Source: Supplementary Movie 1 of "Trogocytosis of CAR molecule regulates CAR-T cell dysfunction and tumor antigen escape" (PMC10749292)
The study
The authors coculture human CAR-T cells (T cells engineered to carry a chimeric antigen receptor against a chosen tumor antigen) with tumor cells, including glioblastoma and prostate cancer lines, and examine the membrane and surface molecules of both cell types during and after contact.

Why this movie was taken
It is part of the basic live-imaging description of the coculture. Green: CAR-T cells targeting the antigen EGFRvIII, stained before coculture with PKH67, a dye that labels cell membrane; the dye does not report the receptor itself. Red: adherent U87 human glioblastoma cells overexpressing EGFRvIII and the fluorescent protein mScarlet. No drug treatment is mentioned. Single panel, live-cell microscope (Zeiss Axio Observer Z1). Images were captured every 3–5 min according to the methods; no clock is printed, the total duration is not stated, and many video frames may be repeats. Scale bar 5 µm.

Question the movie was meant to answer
How do the dyed CAR-T cell and the tumor cell behave over time in coculture, and where is the green membrane dye found?

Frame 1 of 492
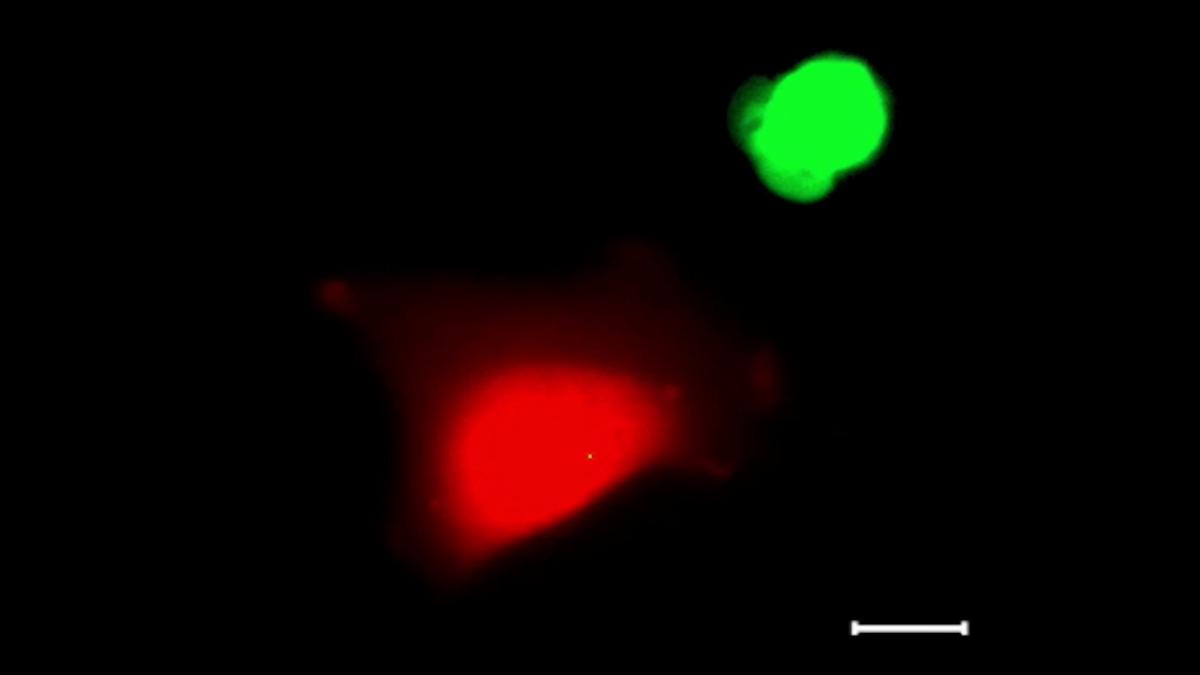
A CAR-T cell and its target are still apart, so this frame is the pre-contact baseline. The glioblastoma cell displays EGFRvIII, a truncated EGF receptor, which the T cell's chimeric receptor binds directly, without needing peptide–MHC. In other CAR-T work, binding triggers signalling, actin remodelling and a tight synapse, through which perforin and granzymes can kill the target. Membrane can also change hands there, by trogocytosis, vesicles or membrane fusion. PKH67 inserts into lipid, so it can reveal where T-cell membrane goes, but it cannot show where the CAR is or whether it is signalling.

The U87 cell is adherent and spread, with thin mScarlet-filled lamellae and pointed extensions about a thick central body, where more cytoplasm lies in the light path; it looks intact, with no obvious blebbing. The T cell is compact, about 6–7 µm across, with two dimmer rounded lobes that are probably membrane protrusions or blebs, consistent with a motile cell but not proof of one. Its saturated signal hides whether dye sits at the surface or also on internal membranes. Essentially all PKH67 is on the T cell; the single-pixel speck over the tumor body is more likely a camera hot pixel than transferred membrane.

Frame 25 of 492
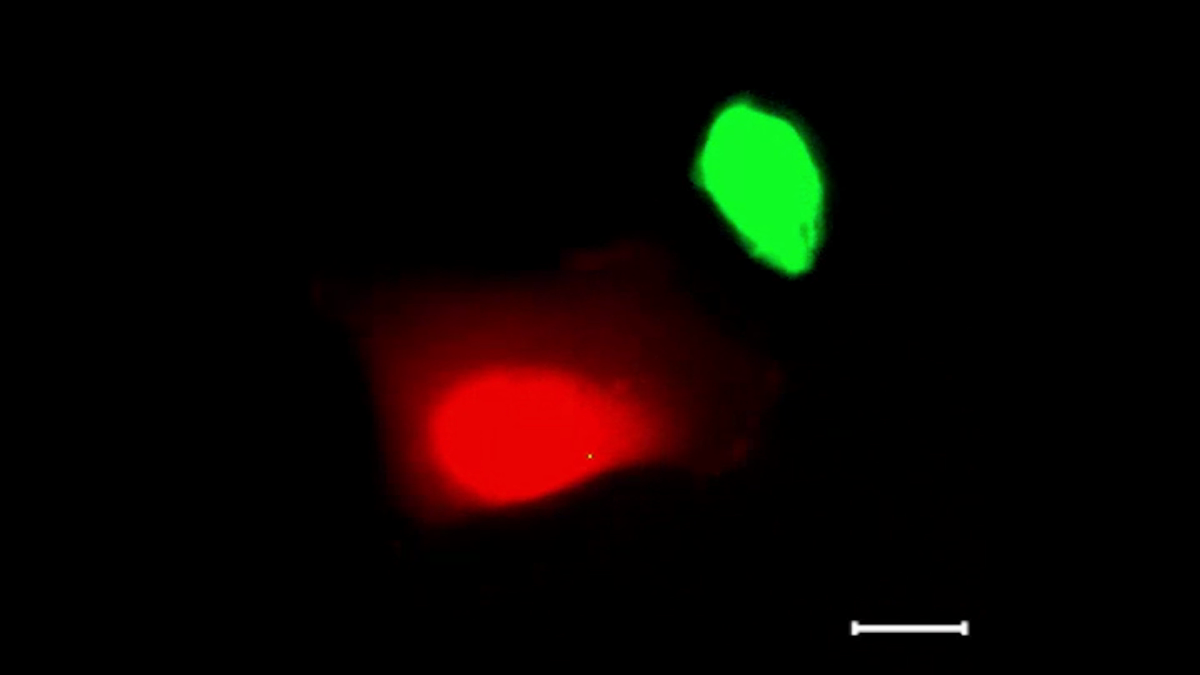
The CAR-T cell has begun crawling toward the tumor cell and has changed from a round body with two lobes to an elongated, tapered shape, about 8 by 5 µm. Its lobes are gone, probably drawn back in as cortical actin and myosin reorganised. Its centre moved roughly 4 µm in what looks like a single acquisition step, about 1 µm/min net if the step is 3–5 min. Crawling T cells often cover several µm/min, so it may have paused or taken an indirect path. Neither chemotaxis nor CAR binding need be involved, because a dark gap remains, although very thin lamellae could go undetected.

The U87 cell is remodelling too: it pulled in its trailing corner on the side away from the T cell and changed its marginal ruffles, as adherent cells do when adhesions turn over. PKH67 remains confined to the T cell. The speck stayed fixed while the tumor body shifted beneath it, supporting a hot pixel.

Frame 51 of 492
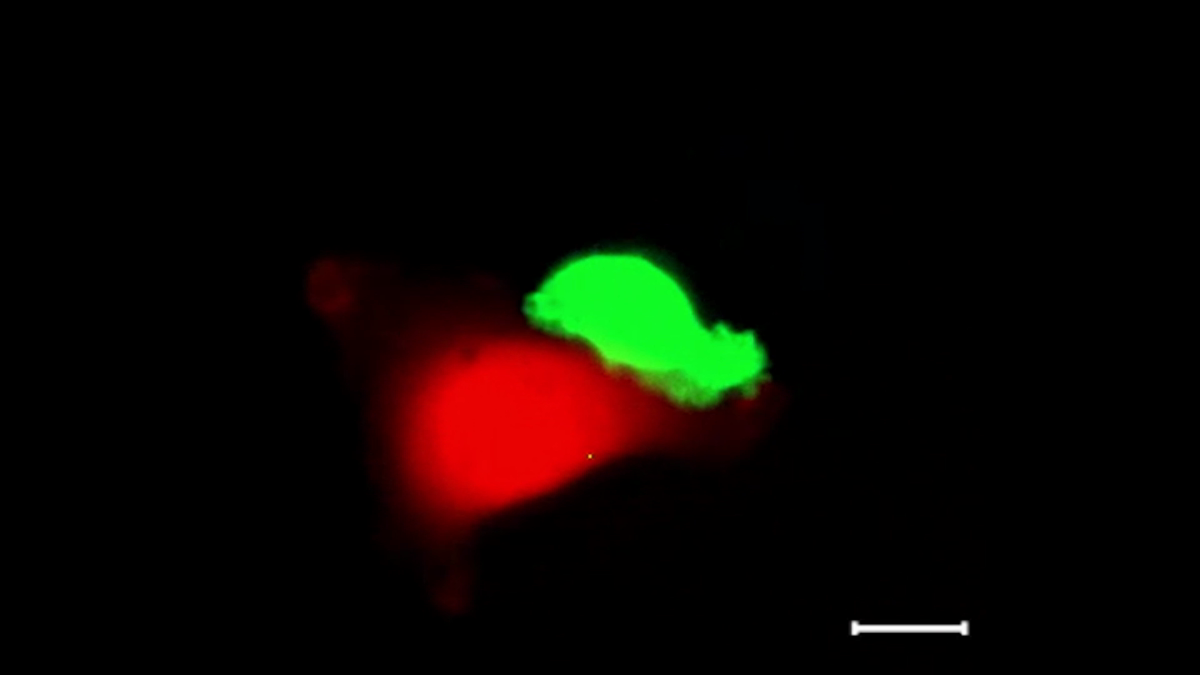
The CAR-T cell has reached the tumor cell and is flattening along it, turning a brief encounter into a broad contact. It first became angular, then spread thin, ruffled PKH67-labelled sheets over the tumor margin, and finally stretched to about 11 µm, one long side following the thick tumor body. Actin-driven spreading probably powers this, and CAR binding to EGFRvIII would favour it, but adhesion molecules such as LFA-1–ICAM-1 could contribute; the shape alone does not prove a signalling synapse.

As the T cell advanced, a thin membrane tether with a bright tip trailed behind it, probably a retraction fibre, then faded from view. It may have been reeled in, shed or lost from focus. No PKH67 has clearly transferred to the tumor cell; mixed signal at the border could be optical overlap.

The U87 cell has drawn in part of its lamella and extended a new process on the side away from the T cell. That could be a response to contact or ordinary motility. Its mScarlet is retained, with no sign of lysis.

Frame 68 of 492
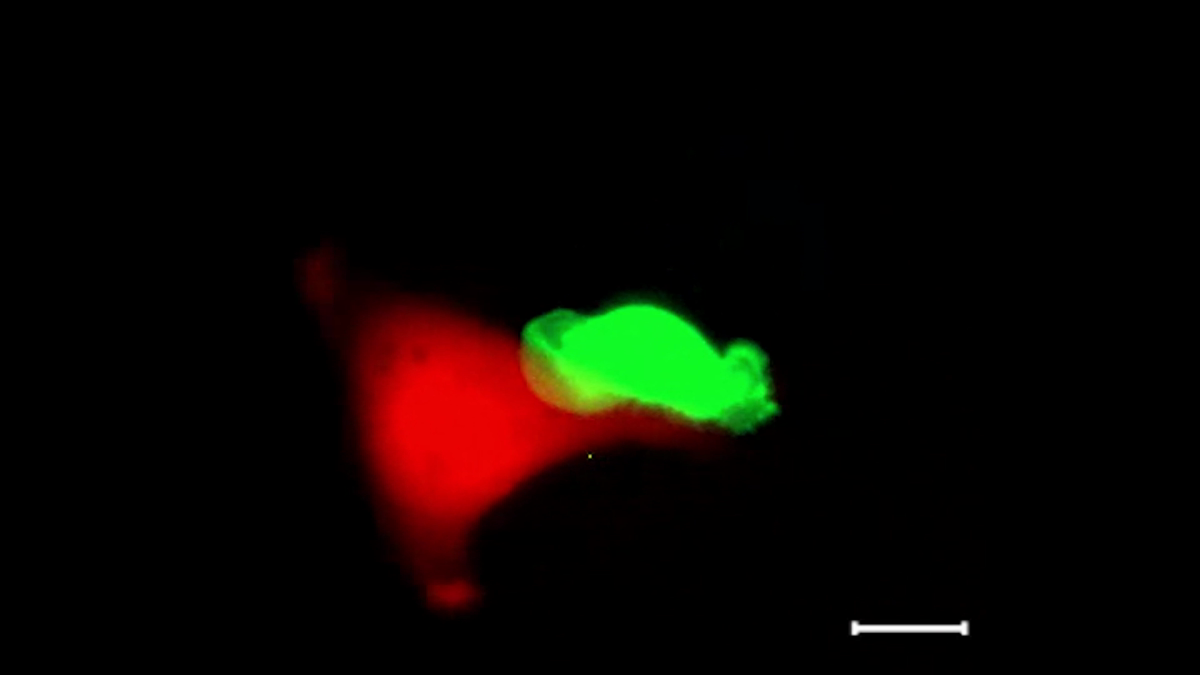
The CAR-T cell is consolidating its contact, pushing membrane from its ends and then over the tumor cell's flank. In what look like two acquisition steps, it first put out rounded lobes at both ends, with bright rims and dim centres, as hollow blebs or curled ruffles would look with a membrane dye. The lobe nearer the tumor body then gave way to a smooth, fan-like sheet about 4 µm across, lying over or under the mScarlet-filled cytoplasm. Actin-driven spreading or pressure-driven blebbing could produce this. The sheet remains continuous with the T cell, so its mixed signal is best read as overlap, not transferred PKH67 or fusion.

The U87 cell body has shifted about 2 µm away while its arm stays beneath the T cell, and its free edge has become concave, probably from actomyosin tension between adhesions. It keeps its mScarlet, so there is no sign of lysis. The fixed speck now lies off the cell, further supporting a hot pixel.

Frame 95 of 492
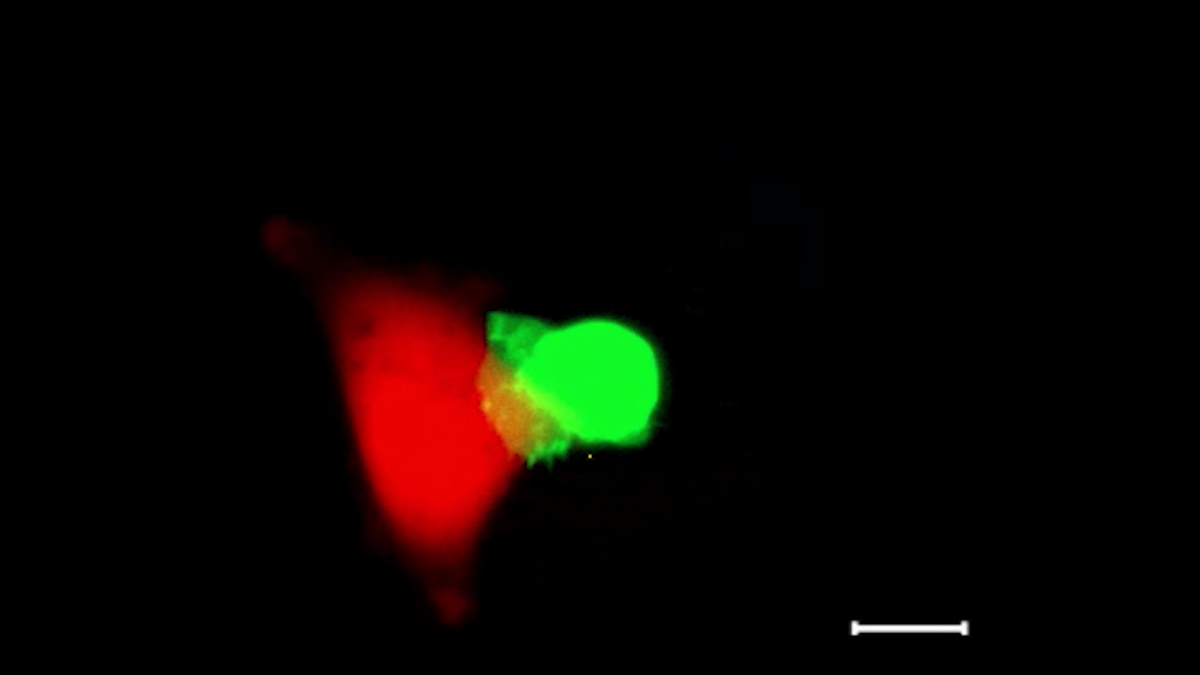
The CAR-T cell is changing from a stretched body into a polarised one, with a rounded cell body behind a broad sheet spread on the tumor flank. In what look like two acquisition steps, it drew in its far end and shortened from about 11 to 8 µm, while the sheet widened to roughly 7 µm. Actomyosin contraction at the rear and actin polymerisation at the front would explain this. Its serrated margin suggests small filopodia or retraction fibres. T cells forming a synapse often round up over such a contact, but a cell crawling onto its neighbour could look similar.

The U87 cell has withdrawn the arm beneath the T cell and lengthened its opposite corner, so loss of that support may also have helped the T cell round up. It keeps its mScarlet and shows no blebbing. PKH67 in the mottled overlap still connects to the T cell, so transfer remains unproven.

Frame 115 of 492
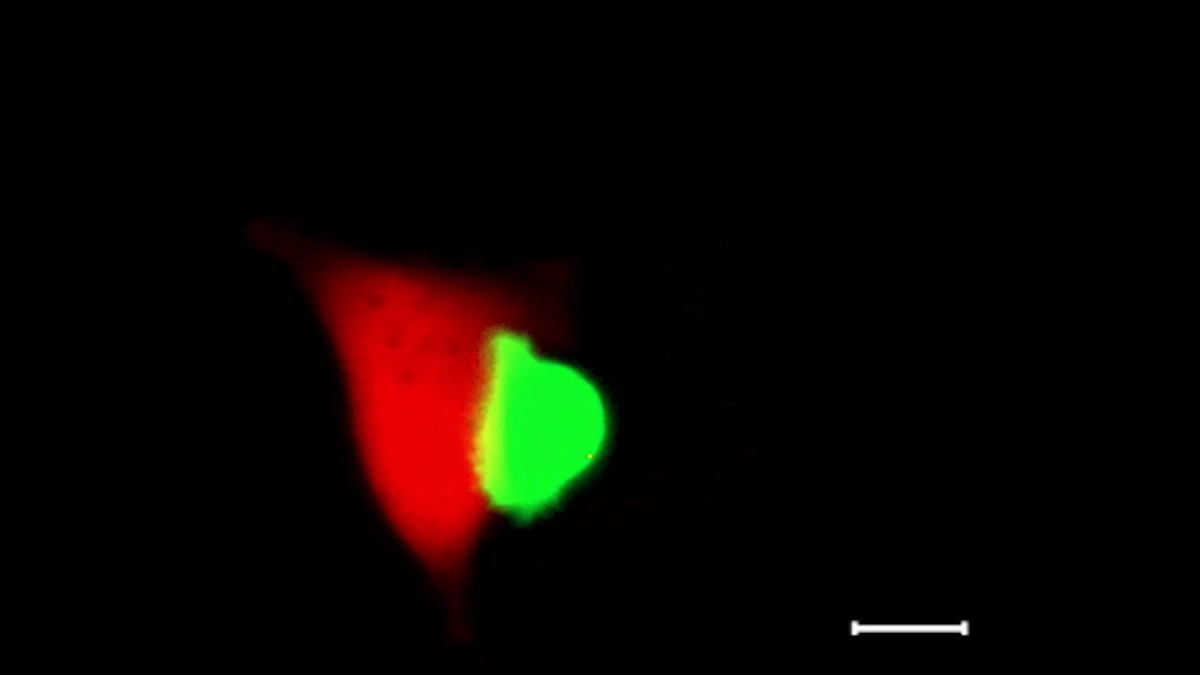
The CAR-T cell is pulling its body up onto the sheet it had spread, turning a thin foothold into a broad, flattened contact. In what look like two acquisition steps, the rounded body first closed in over the sheet, then slid about 1.5 µm along the tumor flank and became a dome, with a flat face about 7–8 µm long against the target. Rear contraction on adhesions at the front would do this. Flattening like this fits a maturing synapse, and CAR–EGFRvIII binding probably helps hold it, but the sliding shows the contact is not yet locked in place.

The U87 cell keeps its mScarlet and has spread a thin new lamella alongside the T cell, so it is still actively motile. Small dark spots in its cytoplasm, now clearer, are probably vesicles or vacuoles that exclude mScarlet; a focus change could also reveal them, and they do not establish damage.

The PKH67 overlap has narrowed to a band continuous with the T cell, largely because the body now sits where the sheet was. No separate deposit shows beyond it, so the earlier mixed signal was probably overlap.

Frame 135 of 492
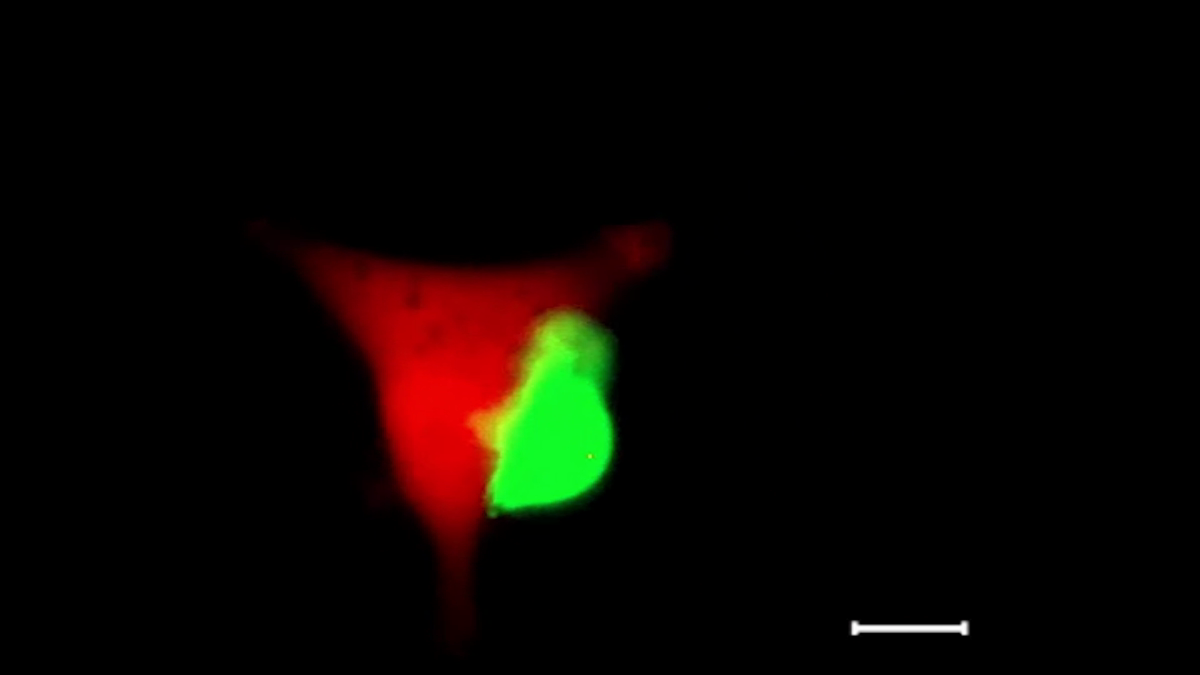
The CAR-T cell is still probing its target, trading one foothold for another along the same flank. In what look like three acquisition steps, it first pushed out a short foot, then a serrated sheet reaching about 3 µm over the tumor cell. It then drew most of that sheet back to a small spur while a rounded lobe, about 3.5 µm wide, appeared at the end facing the tumor cell's new arm. Local actin assembly and disassembly would explain this switching; the smooth lobe could instead be a pressure-driven bleb. This restlessness weakens the case for a mature, stable synapse, although contact is never lost.

The U87 cell has turned its thin lamella beside the T cell into a tapered arm with a widened tip. Its concave edges between three processes suggest contractile tension between adhesions. It keeps its mScarlet and shows no blebbing.

PKH67 stays continuous with the T cell, and the withdrawn sheet left no obvious deposit, again favouring overlap over transfer.

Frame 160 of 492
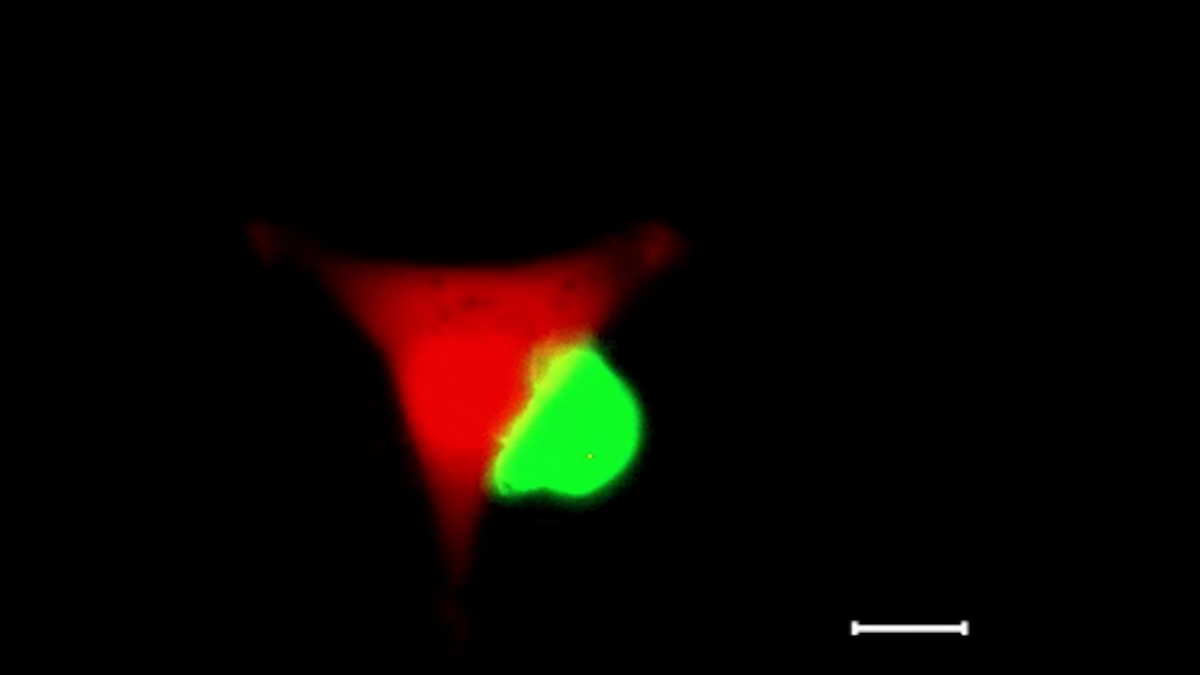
The CAR-T cell has stopped probing with separate feet and gathered itself into a compact dome, with one nearly straight face about 8 µm long against the tumor flank. In what look like two acquisition steps, the rounded lobe first condensed into a small knob as the spur merged into a continuous fringe; the knob then disappeared and the body bulged about 1 µm outward, away from the target. Cortical actomyosin contraction would pull in such protrusions and round the free side, while adhesion, probably including CAR–EGFRvIII binding, keeps the other side flat. This fits a synapse better than the earlier restlessness did, but a small dim sheet still spreads at one end, and shape cannot show signalling.

The U87 body has shifted about 1 µm toward the T cell, and its process beside the T cell's other end has thinned almost to a break before its faint tip, suggesting retraction under tension. It keeps its mScarlet and does not bleb.

The withdrawn spur left no visible PKH67 deposit, so overlap remains the simplest reading.

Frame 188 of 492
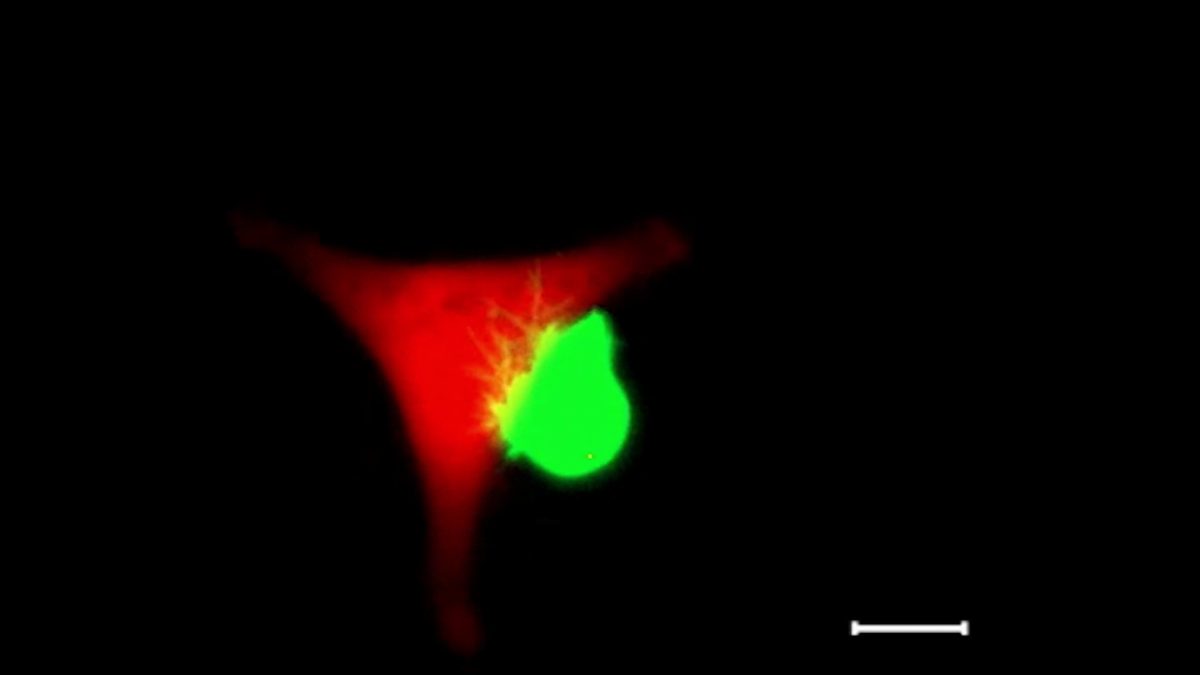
The CAR-T cell has switched from broad sheets to fine, branching projections that reach over the tumor cell. The fringe first sharpened into a spur and then became serrated. In the last two apparent acquisition steps it grew into a fan of PKH67-labelled filaments, the longest about 3 µm, while the body slid roughly 1 µm along the flank. These are probably actin-driven filopodia, which give the receptor and adhesion molecules more surface to search. Retraction fibres alone fit poorly, because many filaments extend beyond where the sheet had been. Dye spreading into the tumor cell's own membrane folds is also possible. A dim rounded lobe swelled at one end of the T cell and was gone a step later, as a pressure-driven bleb would be.

A tiny PKH67-positive dot lay apart from the edge, about 1 µm away, before the fan grew. It could be shed membrane or the tip of a filament too thin to see, so it is only a candidate for transfer.

The U87 cell's thinned process faded almost completely, as retraction would predict, but then regrew as a thick, blunt arm. With its mScarlet retained and no blebbing, the tumor cell still remodels actively under contact.

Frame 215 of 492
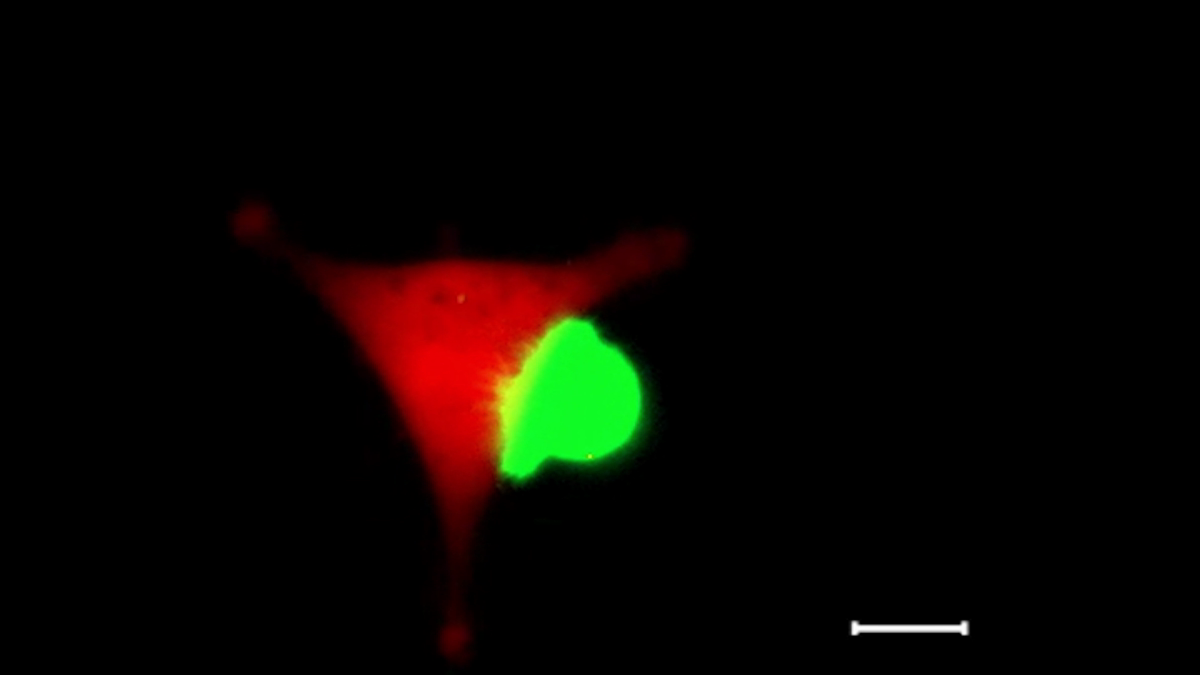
The CAR-T cell has withdrawn most of its filament fan and returned to a broad contact, and this time it has probably left PKH67 behind. In the first of two apparent acquisition steps, the long projections collapsed to a short fringe and the body spread along the flank, with a small foot at one end. In the second, the contact evened out to about 7.5 µm.

A small PKH67-positive dot lies near the reach of the former filament tips. It then moved about 1 µm farther from the T cell, so it is no fixed hot pixel. It may be the same dot that stood apart before the fan grew, about 2 µm away, although the fan hid it in between. It is the strongest transfer candidate so far: a filament tip may have pinched off, or the tumor cell may have taken up a vesicle. Whether it lies on or inside the tumor cell is unresolved, and a very thin tether could escape detection.

Two U87 processes have thinned to necks with rounded tips nearly in place, suggesting contraction against remaining adhesions. This could be stress or ordinary retraction; mScarlet is retained, with no clear lysis.

